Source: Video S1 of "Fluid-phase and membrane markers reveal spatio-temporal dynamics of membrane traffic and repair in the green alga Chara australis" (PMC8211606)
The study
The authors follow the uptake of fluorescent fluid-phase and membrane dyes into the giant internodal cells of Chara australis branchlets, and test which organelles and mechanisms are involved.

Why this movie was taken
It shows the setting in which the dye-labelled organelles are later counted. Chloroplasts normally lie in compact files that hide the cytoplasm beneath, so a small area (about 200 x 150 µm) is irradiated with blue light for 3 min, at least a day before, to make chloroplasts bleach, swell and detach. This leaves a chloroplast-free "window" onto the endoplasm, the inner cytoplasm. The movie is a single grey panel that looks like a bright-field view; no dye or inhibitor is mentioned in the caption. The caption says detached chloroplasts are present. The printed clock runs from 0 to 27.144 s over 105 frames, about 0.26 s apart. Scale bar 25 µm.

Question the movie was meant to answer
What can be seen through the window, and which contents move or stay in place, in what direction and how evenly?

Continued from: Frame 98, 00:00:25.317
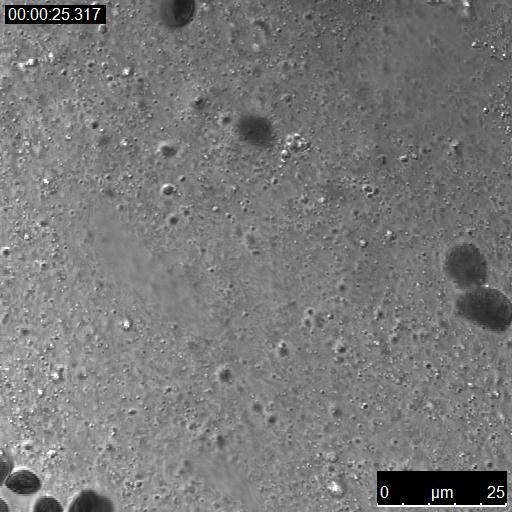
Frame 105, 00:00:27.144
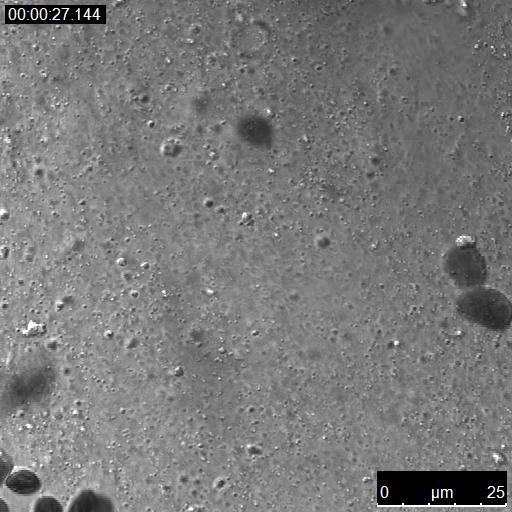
The endoplasm streams on to the end of the movie without pause or reversal, and two aggregates show how strongly the path taken sets the speed. One enters upstream at about 28 µm/s and quickens to 45 as it crosses toward the faster left side. The other slides across the faces of both anchored chloroplasts at the right, one after the other, at only 15–21 µm/s without dislodging either, so this cortical layer holds while cargo moves beneath it, slowed by a weak lane or by drag.

A very blurred body about 10 µm across, probably a detached chloroplast, emerges beside the lower-left anchored group. It makes about 30 µm/s, while a bright clump just ahead pulls away at 40. Farther in, a faint, still more blurred shadow drifts at only about 22–26 µm/s in a lane where sharp cargo makes 45. Such differences within one lane again point to shear with depth, though the size of the blurred bodies may contribute.

The aggregate skirting the fixed dark body averages about 35 µm/s. That body, the pale ring and all marginal chloroplasts stay put, and the upper-right granules barely shift: a moving endoplasm inside a stationary cortex.

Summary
This giant internodal cell keeps a stationary cortex around a moving endoplasm. In characean cells, myosin-coated endoplasmic reticulum pulls along subcortical actin and drags the fluid with it; in light-made windows streaming recovers to near-control rates within a day (PMC12086157). The movie cannot show these motors, but the motion fits, and in the same study's movie of a cell treated with cytochalasin D, which disrupts actin, no such current is seen.

From the first seconds to 27.144 s, the endoplasm streams from lower right to upper left without visible pause. Central and left-hand cargo mostly moves at 35–50 µm/s and right-hand cargo at about 20–30. Loose chloroplasts arrive in bouts, mainly at 0–11, 12–17 and 18–25 s, between granules, aggregates and organelle-poor patches. Many enter slowly, at 20–30 µm/s, and quicken as they cross. Many also tumble. A cleft chloroplast keeps to the slow side past a fixed pale ring at 21.9 s and leaves without being held.

The chloroplasts at the lower left and right hold their places, even when an aggregate crosses both right-hand ones at the end. The blurred dark body also stays fixed while sharp cargo crosses it, so it probably lies at another depth.

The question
The movie answers clearly what moves, what stays and in which direction. Granules, aggregates, organelle-poor patches and detached chloroplasts travel toward the upper left, shown by displacements between successive frames throughout. The marginal chloroplasts, dark body and pale ring stay; the chloroplasts and dark body shift by less than 0.1 µm over 27 s.

Evenness is answered partly. Direction is nearly uniform, with some oblique convergence toward the left, where flow quickens downstream. Flow is steady in time: about 47–52 µm/s near the left and 41–47 in the centre from start to end. Speed varies more than twofold across the window. A single focal plane cannot fully separate lane from depth, and without labels the small organelles, and any nucleus, cannot be identified.

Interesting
1. Flow weakens toward the right. Granules at the far right edge stay unmoved from 0 to 27.144 s, and successive bright clusters near the upper right creep downstream at about 1–3 µm/s. This could mark a neutral line, or cortical attachment. I am confident of the gradient, not its cause; no opposite stream appears in the window. Widening the window to seek one, and labelling actin, would test it.

2. Cargo in neighbouring or overlapping paths differs in speed: at 20–21 s a crescent chloroplast trails a nearby clump, and very blurred shadows drift at about 6–8 µm/s (3–11 s) and 22–26 µm/s (26–27 s) where sharp cargo is much faster. Shear with depth is likely, as measured in Nitella (PMC4690613), though size or direct motor attachment could contribute. Fast imaging at several depths, with inert beads of different sizes, would separate these.

3. One detached chloroplast carries a recurring cleft, and the crescent keeps a faint lobe (20–22 s). Stable division furrows occur in Chara chloroplasts (PMC12086157), so the cleft need not be damage. Light-induced swelling with displaced thylakoids is moderately likely for the crescent; folding or an adhering vesicle remain possible. The cleft chloroplast also turns far faster than sideways shear would turn it, while the crescent turns slowly; rolling in depth or the known active rotation by actin rings could explain this. Chlorophyll fluorescence with envelope and actin markers, compared with unirradiated cells, would test these.

